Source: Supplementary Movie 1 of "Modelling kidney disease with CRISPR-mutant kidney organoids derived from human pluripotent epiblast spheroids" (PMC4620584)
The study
The authors grow human pluripotent stem cells between two layers of dilute Matrigel-type matrix, then apply a differentiation regimen, and ask what epithelial structures and functions, including kidney-type ones, such cultures can model.

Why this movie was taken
It is part of the basic description of the differentiation protocol. Cells are plated sparsely, covered with matrix the next day, and about 48 h later given 12 µM CHIR99021, a GSK3β inhibitor, then B27-supplemented medium. The paper also used a longer version with a WNT inhibitor (IWP2); which version was filmed is not stated. The cell line is not stated (probably H9 embryonic stem cells, unmodified). Single-panel brightfield time lapse, no fluorescent markers. The day is printed at lower left, from day 1 to day 17, in 13 frames; what day 1 is counted from is not stated. Scale bar 100 µm.

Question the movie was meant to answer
How do the form and arrangement of the cells and colonies change, if at all, over the course of the regimen, and when?

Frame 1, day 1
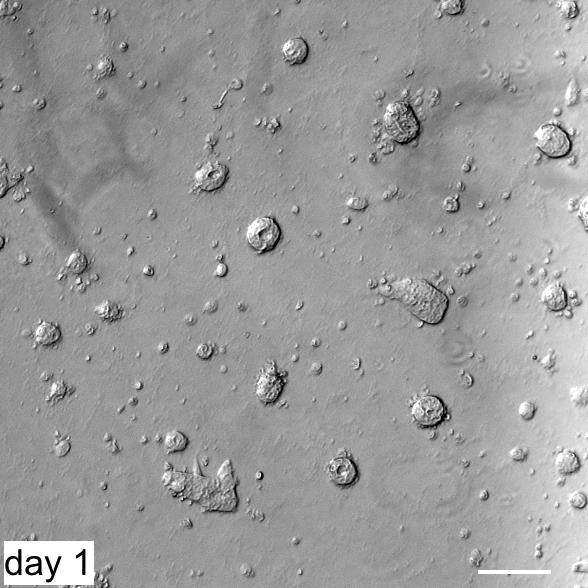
Human pluripotent stem cells are epithelial cells. They adhere through E-cadherin and tight junctions, and in other work, when basement-membrane matrix (laminin, collagen IV) surrounds them, they orient their apical surfaces inward and open a shared lumen, much as the epiblast does. The regimen then tests this state: CHIR99021 blocks GSK3β, so β-catenin is stabilised and WNT targets are switched on, which typically drives a primitive-streak-like exit from pluripotency and often an epithelial-to-mesenchymal transition. B27 medium then lets the descendants differentiate, and the question is whether they stay epithelial, scatter or rebuild an epithelium.

At day 1 the cells sit in small, well-separated colonies. Most are compact, smooth-edged spheroids about 35–55 µm across, so cell–cell adhesion is probably strong. Several have a central depression or ring, consistent with an early lumen, although relief contrast alone cannot prove a cavity or its polarity. Two larger colonies, roughly 100 µm long, remain flat and angular with drawn-out corners, suggesting they are still spread on the lower matrix. Rounded bodies of single-cell size or smaller lie between and around the colonies; many are probably dying cells, a common result of sparse plating. Nothing here shows whether CHIR has been added, since the clock's zero is unstated.

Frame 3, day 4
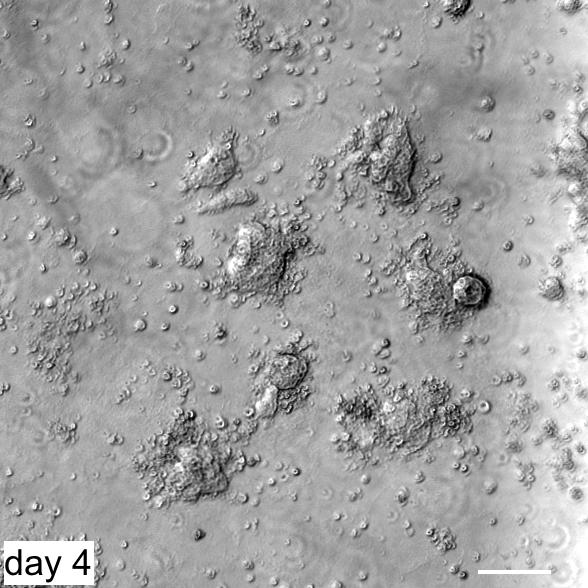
The colonies first expanded as cohesive epithelia and then lost that cohesion. By day 2 many had enlarged to about 90–160 µm with mostly continuous borders, and two neighbouring spheroids had apparently merged into one bilobed colony, so E-cadherin adhesion was probably still strong. One ringed spheroid covered nearly four times its day 1 area, more than a day of division would usually give, so its cells had probably also flattened and spread. Its larger sunken floor fits an expanding lumen, or a colony spreading with a raised rim.

Between day 2 and day 4 the colonies broke down: ragged cores remain, haloed by rounded single-cell-sized bodies that also litter the matrix, and the sunken centre is no longer distinct. Some smaller colonies have left only loose clusters. The timing suggests CHIR: in other work, 12 µM CHIR with activin made human pluripotent cells lose E-cadherin, express the EMT marker SNAIL and detach from one another within two days (PMC6130871). The released bodies could therefore be dissociating cells in EMT as well as dying ones, and their roundness does not separate the two. A compact, smooth-rimmed ball now sits at the edge of one core, where the intact colony extended at day 2; it may be a part that stayed cohesive and rounded up, so the response is uneven.

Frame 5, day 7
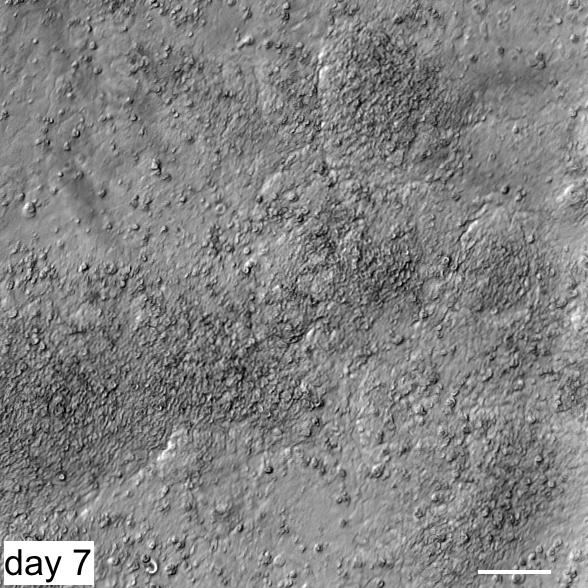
The survivors have left the colony state and built a continuous cell layer, then begun to crowd within it. By day 5 the ragged cores had dispersed into a nearly confluent sheet, with elongated, spindle-like cells in the sparser areas. Cells covered about a third of the field at day 4 and almost all of it at day 5, too fast for division alone, so they probably spread and migrated, assuming the field was held. This fits a WNT-driven EMT toward primitive-streak-like mesoderm, though no marker confirms that identity. Many of the released cells evidently remained viable and motile, even if some of the round bodies were dying.

From day 5 to day 7 the loose round bodies became fewer, and small, tightly packed cells formed broad, slightly raised patches, some with sharp ridged margins, separated by thinner sheet. Proliferation, local aggregation or both could produce this, probably after CHIR withdrawal. No lumen or tubule is evident, so crowding alone does not show that an epithelium has re-formed.

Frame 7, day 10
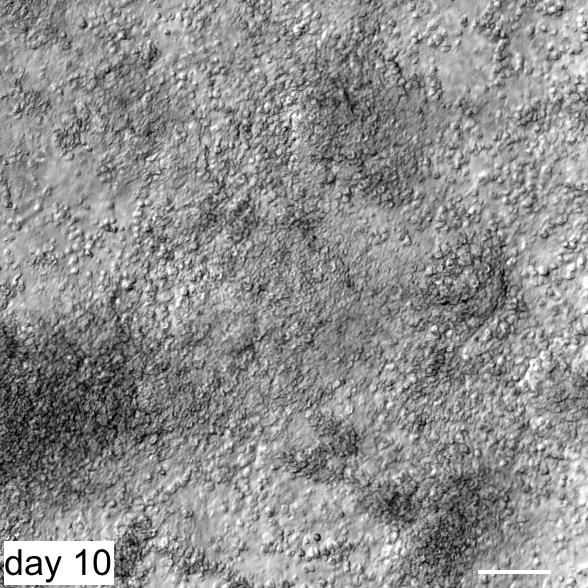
The cell layer is thickening into a multilayer with dense mounds, which is how mesenchyme behaves when it proliferates and condenses. By day 9 one day 7 patch had become a much more opaque mass, and a second compact mound had arisen where cells were only loosely crowded before. Rounded cells had also reappeared in large numbers across the thinner sheet. By day 10 much of the smooth sheet between mounds had filled with small, bumpy cells, so the mounds' edges are less distinct, though a rounded mound about 100 µm across still stands out.

Division and local aggregation probably both contribute. The rounded cells could be piling up, dividing or dying, and brightfield cannot separate these. In kidney differentiation, nephron progenitors condense before undergoing mesenchymal-to-epithelial transition; these mounds could be such a stage, but their identity is unmarked. No clear lumen or tubule has formed, so epithelial rebuilding is not yet evident.

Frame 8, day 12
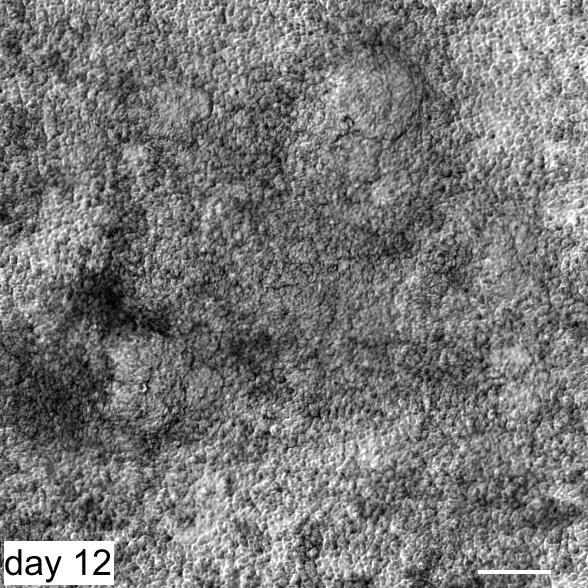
The cells have closed the layer and are now sorting into rounded, bounded domains, the first clear hint since day 4 of organization beyond crowding. The thin, smooth sheet that remained at day 10 is gone, and small, tightly packed cells cover the whole field, so proliferation has probably continued. A domain about 130 µm across has gained a curved margin at the site of a patch that had been crowded since day 7, and it has changed from darker to paler than its surroundings, so this condensation has apparently reorganized in place. Another of roughly 115–145 µm, with a smaller round neighbour, lies at the edge of the old opaque mass, which has partly given way to lighter tissue beside a new dense ridge. A third, smaller pale domain, under 100 µm, has a curved margin on one side. The day 10 mound is no longer distinct, so some condensations are remodelled or buried.

In kidney differentiation, nephron progenitors aggregate and then epithelialize into renal vesicles. Smooth boundaries would fit the start of that transition, with cadherin adhesion compacting the cells, but local thickness or focus could also contribute. No clear lumen or tubule is visible, so epithelial rebuilding remains a guess.

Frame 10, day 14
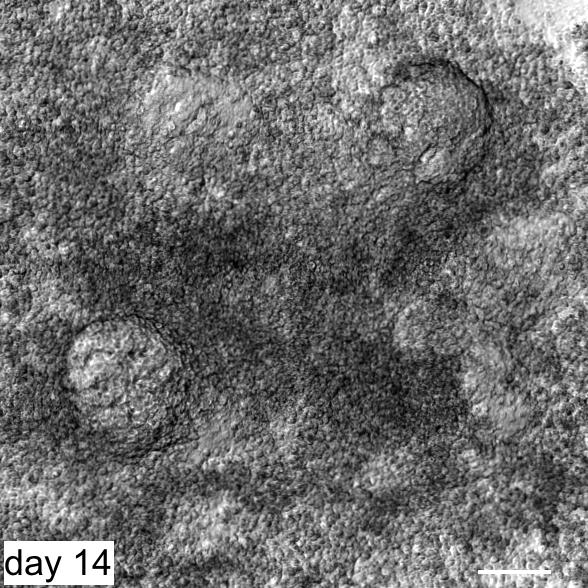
The rounded domains are becoming discrete multicellular bodies, and the cells inside at least one are now organizing separately from the surrounding mesenchyme-like layer. The two largest have persisted since day 12 and grown, one to about 170–200 µm and the other to about 150–175 µm, with sharper curved margins, so focus alone is now a weak explanation for their outlines. By day 13 the larger contained a curved internal cleft around a rounded lobe, and by day 14 several winding ridges and grooves fill it. The other has a short slit beside a small lobe near its rim. Elsewhere, paler patches have broadened but remain poorly bounded.

In other work, early nephron epithelia polarize, then elongate and fold into compact tubular organoids. The folds could be such epithelia, making mesenchymal-to-epithelial transition more plausible than at day 12. These bodies are probably too large to be single renal vesicles and may each hold several epithelial units. Irregular packing or surface buckling could also make grooves, and no open lumen is resolved.

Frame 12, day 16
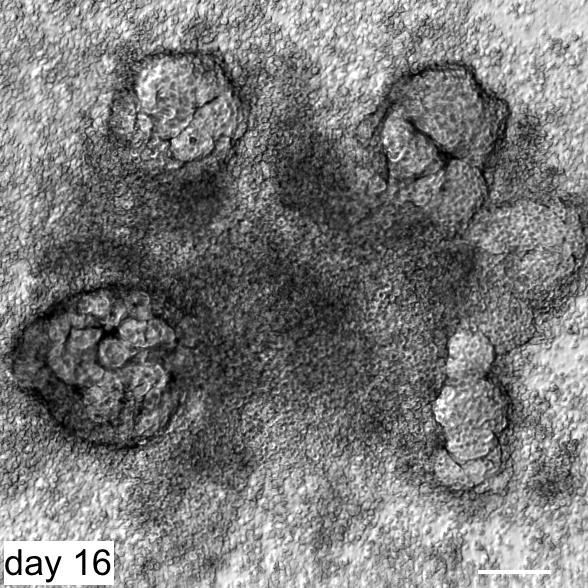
Several bodies are now subdividing into smooth-walled lobes and winding, tubule-like segments, the strongest sign yet that cells have rebuilt cohesive epithelia from the mesenchyme-like layer. The most advanced body has expanded to about 225 by 265 µm at its outer rim; its shallow grooves sharpened at day 15, then resolved by day 16 into rounded profiles roughly 40 µm wide, separated by deep gaps. Its neighbour's slit became clefts dividing it into about three lobes. The pale patches I called poorly bounded were probably earlier stages: one gained a margin by day 15 and is now lobed, while another is elongated and constricted into segments. A third is rounded but only faintly creased, so maturation is staggered.

In kidney organoids, nephron epithelium polarizes, elongates and coils as adhesion and actomyosin shape it, and the surrounding cells remain stroma-like. That makes mesenchymal-to-epithelial transition probable and surface buckling less convincing. The gaps lie between lobes, so they do not demonstrate lumens, and nephron identity remains unmarked.

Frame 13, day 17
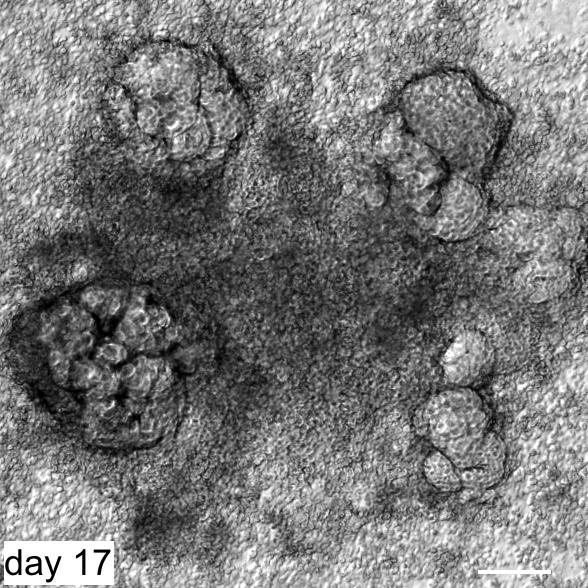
The rebuilt epithelia are still folding and partitioning, with little further growth in overall size, so reshaping now outpaces expansion. The elongated body changed most: its upper constriction deepened into a gap, its middle rounded up, and its lower end resolved into a curved, smooth-walled segment beside an oval lobe about 50 µm long. The lobes may still be joined outside the focal plane, as loops of one tubule would be. In its lobed neighbour the central part broke into smaller knobs while the largest lobe stayed undivided, and the faintly creased body now has a rounded lobe, so late starters are following the same path. The most advanced body has deeper gaps between knobby clusters.

Epithelium lengthening within a confined mass would probably coil this way, helped by junctional tension and basement membrane. Overall, the movie shows cohesive colonies, dispersal, a crowded layer, then staggered tubule-like organoids from about day 13. Lumens, polarity and nephron identity still need markers.

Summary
Human pluripotent stem cells start as adhesive epithelia, lose that organization during the regimen, and later rebuild epithelium-like structures. At days 1–2 they formed compact colonies that grew and spread, some with lumen-like centres. Between days 2 and 4 the colonies broke into ragged cores and loose round cells. The timing fits CHIR stabilizing β-catenin and dissolving E-cadherin junctions, as seen with 12 µM CHIR plus activin elsewhere (PMC6130871), perhaps with some cell death, but the addition is not marked. By day 5 survivors had spread from about a third of the field to a nearly confluent sheet with spindle-like cells, consistent with an EMT toward mesoderm. From day 7 to day 10 they crowded into patches and mounds, probably by division and aggregation, and by day 12 tightly packed cells filled the field and rounded domains appeared. Internal clefts were visible from day 13, and by days 16–17 bodies up to about 225–290 µm had divided into smooth-walled lobes and curved, tubule-like segments. Mesenchymal-to-epithelial transition, driven by renewed adhesion and polarity, is the likeliest explanation; the cells between the bodies stayed tightly packed without such lobes.

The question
The movie answers the question about form clearly: separate colonies become a dispersed cell population, then a crowded continuous layer, then discrete, lobed, tubule-like organoids. Breakdown falls between days 2 and 4, the sheet is present by day 5, crowding begins by day 7, and bounded domains appear at day 12. Folding is visible by day 13, is extensive in the most advanced body by day 14, and is widespread by days 16–17. Timing is limited to frame intervals, and clock zero is unstated. The mechanism is only partly answered: EMT and its reversal fit the shapes, but nephron identity, polarity and open lumens are not shown. One field, with no untreated culture beside it, cannot show how reproducible the sequence is or that the regimen caused each step.

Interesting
1. By day 17 five organoids lie around a dense, opaque central area, which stays unlobed. Four are roughly 360–480 µm from their neighbours around this area, but the fifth is only about 200 µm from one of them, and five bodies of this size scattered at random would be spaced similarly. A thick centre might favour epithelia at its margin, or the pattern may be chance. Low confidence; map positions and tissue thickness across many wells while changing plating density or WNT dose.

2. Three organoids arise at or beside patches already crowded at day 7, but the central patch yields only dense tissue, and the compact mound of day 9 has no organoid at its own position later. Crowding may help without being sufficient. Moderate confidence in the positions, since the tissue shifts between frames, and low in lineage; track sparsely labelled cells with a SIX2 or PAX8 reporter.

3. Organoids mature unevenly and differ in form: at day 17 one lobe is large and undivided while another body is knobby throughout. These could be different nephron segments, such as podocyte-like and tubular epithelium, or different stages. The difference is clear, its meaning a guess; stain for podocalyxin/WT1, LTL and E-cadherin, with confocal sections to locate lumens.

